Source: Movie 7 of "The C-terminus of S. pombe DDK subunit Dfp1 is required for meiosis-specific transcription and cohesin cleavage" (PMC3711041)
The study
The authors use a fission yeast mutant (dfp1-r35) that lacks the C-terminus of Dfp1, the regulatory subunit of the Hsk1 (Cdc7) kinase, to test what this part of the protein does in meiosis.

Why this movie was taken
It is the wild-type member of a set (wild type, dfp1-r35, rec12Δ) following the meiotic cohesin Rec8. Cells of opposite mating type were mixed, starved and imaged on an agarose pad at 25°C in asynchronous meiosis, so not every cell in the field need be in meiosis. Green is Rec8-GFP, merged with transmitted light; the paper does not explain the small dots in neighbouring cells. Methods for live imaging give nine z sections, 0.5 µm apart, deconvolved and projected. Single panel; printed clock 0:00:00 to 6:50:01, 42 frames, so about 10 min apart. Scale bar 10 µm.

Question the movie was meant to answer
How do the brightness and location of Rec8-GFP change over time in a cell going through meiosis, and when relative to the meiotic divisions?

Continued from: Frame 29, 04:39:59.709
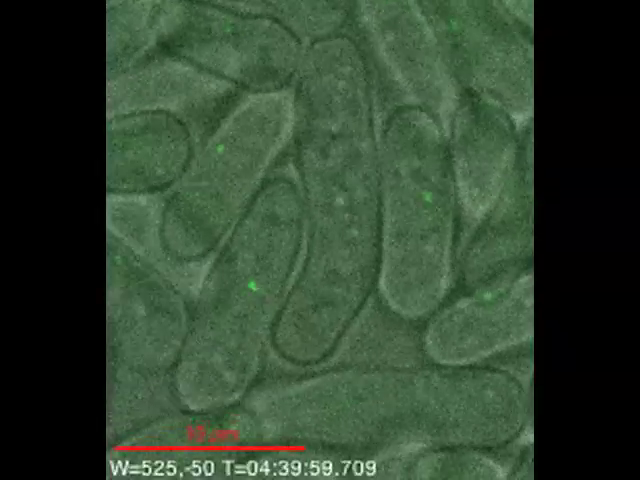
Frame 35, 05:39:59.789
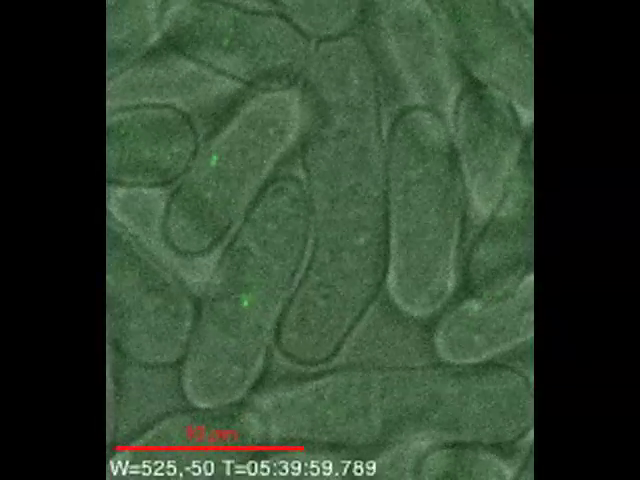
The zygote remains without a distinct Rec8 focus, now two hours after its last dots disappeared and three hours after anaphase I, so it shows no sign of reloading cohesin. This fits removal of the protected centromeric pool at an inferred anaphase II. Its outline is intact, but no definite spore walls can be made out; forespore membranes may be maturing unseen, or sporulation may be slow or stalled on the pad.

One non-zygotic neighbour, which held a sharp dot until 5:20, shows none at 5:30 or 5:40, with no change in its outline and no septum. Other dots dimmed at 5:30 too, so focus slipped then, but they recovered at 5:40 and this one did not. It may have lost its Rec8, or moved out of focus on its own. Dot loss by itself therefore does not prove anaphase II, which in the zygote rests on the earlier sequence of arm loss, two persistent dots, then loss of both. Of two other neighbours that keep dots, one has faded to about half its brightness of an hour ago, while the other varies without a steady decline, so bleaching alone does not set how bright the dots look.

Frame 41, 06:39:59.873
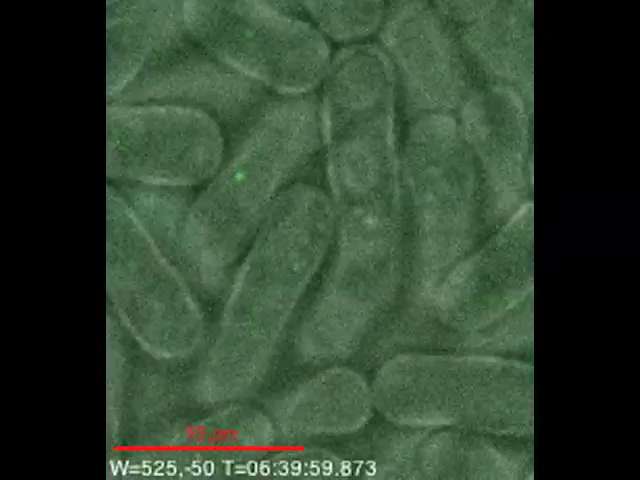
The zygote has probably packaged its nuclei into spores, which makes the inferred second division more convincing. From 6:30, rounded bodies appear in a row along its 17 µm length and persist at 6:40. Three are fairly clear, each about 2.5-3 µm across, and a less distinct fourth probably lies between the middle and far-end ones. In other work, forespore membranes grow from the spindle pole bodies during meiosis II and enclose the four nuclei, so a row of four fits a young ascus, although walls and DNA are unlabelled. The bodies emerged as focus changed across the field, so they may have formed earlier; my suggestion that sporulation was slow or stalled now looks less likely.

No distinct Rec8 focus returns, so the products appear to lack concentrated cohesin, as expected after the centromeric pool is cleaved.

One non-zygotic neighbour's dot fades to a diffuse patch by 5:50 and is gone by 6:10, while another cell keeps its dot throughout, so such losses vary between cells.

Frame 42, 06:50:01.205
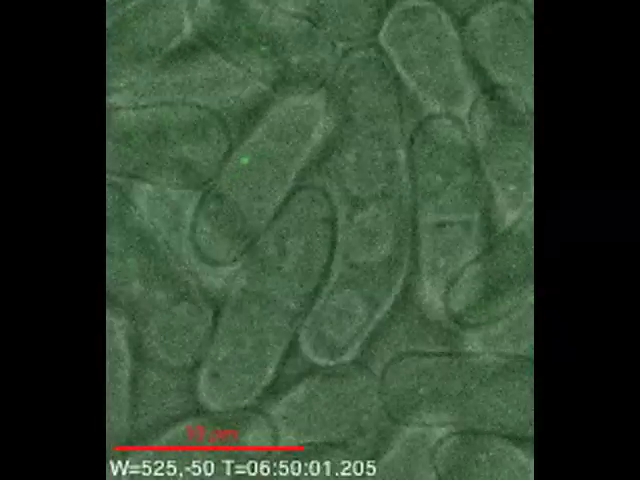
The zygote has most likely completed meiosis and become a four-spored ascus. As focus shifts toward its far end, the doubtful third body is now clear, about 2.5 µm across, between the middle and far-end ones. The body at the opposite tip has blurred but was distinct ten minutes ago, so the two time points together support four spores in a row. Sharper focus, not new growth, probably explains the change.

No distinct Rec8 focus returns. In this cell, chromosome-wide Rec8 therefore lasts through horsetail movement and falls sharply at anaphase I (2:30-2:40); a single spot per nucleus persists to 3:30, then disappears at an inferred anaphase II. This fits two-step separase cleavage and is the probable wild-type timing for judging the Dfp1 mutant.

One non-zygotic neighbour keeps its dot, still unidentified. The neighbour that lost its dot at 5:30 now shows a line across its middle, faintly visible already at 6:20 and probably a septum. That cell may therefore have divided by mitosis around or after the dot's loss, which would fit a mixed population, but one case cannot link the two events.

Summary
In meiosis, Rec8 cohesin holds sister chromatids together. In other work, separase removes it from chromosome arms at anaphase I and from Sgo1-PP2A-protected centromeres at anaphase II. The zygote followed from the start kept Rec8 throughout one nucleus while that nucleus stretched, recoiled and travelled until about 1:40, probably pulled by dynein in horsetail movement. A brief rounding at 1:30 was only a pause. From about 1:50 the nucleus stayed near the cell middle, and by 2:30 it had two joined lobes, perhaps homologues under spindle tension. By 2:40 it had become two nuclei about 7 µm apart, with most Rec8 gone. From 2:50 to 3:30 each kept one spot, probably clustered centromeres, first nearly 14 µm apart, then about 12 and finally 10-11 µm. Neither spot was distinct at 3:40, consistent with anaphase II, and none returned. Rounded bodies from 6:30 support a four-spored ascus by 6:50. Identity across the 1:10 field jump rests on matching neighbours and their dots.

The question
The movie answers this partly: clearly for meiosis I, less so for meiosis II. Rec8-GFP fills the undivided nucleus until 2:30, falls at least about fivefold as two nuclei appear at 2:40, persists as one spot per nucleus from 2:50 to 3:30, and is not distinct at 3:40. The centromeric pool therefore outlasts most of the arm signal by roughly an hour. Before 2:30 the area covered by Rec8 roughly halves; rounding up of a long nucleus would account for much of that, but saturation could hide a gradual loss. Ten-minute sampling cannot order cleavage and movement. Anaphase II is inferred from spot loss and later spore-like bodies, because DNA, spindle and centromeres are unlabelled. One cell, probably wild type, shows the sequence but not its variability. In another movie of the set, rec12Δ by its numbering, separated nuclei stay brightly filled with Rec8 for about 50 minutes, so separation need not coincide with a sharp fall.

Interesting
First, a dim nucleus-wide signal at 2:40 is gone by 2:50. It could be cleaved Rec8-GFP awaiting degradation, or residual arm cohesin. I am moderately confident it is real, since it fills both nuclei and neighbours' dots stay bright. One-minute imaging of cleavable and separase-resistant Rec8, with proteasome inhibition, would separate these.

Second, the poleward spot at 2:40 is nearly twice as bright in one nucleus as in the other. The nuclei might differ in protected cohesin or timing, but the order reverses at 3:00, so focus or projection is more likely, and confidence is low. Unsaturated z-stacks with centromere and Sgo1 markers in many cells would test this.

Third, dots in non-zygotic cells move and disappear at different times; one cell loses its dot between 5:20 and 5:30 and shows a probable septum, faint at 6:20 and clearer at 6:50. They may be centromeric Rec8 in starved cells, perhaps lost when some divide by mitosis, or autofluorescence. Confidence is low. Untagged controls and a centromere marker, followed through refeeding, would tell.

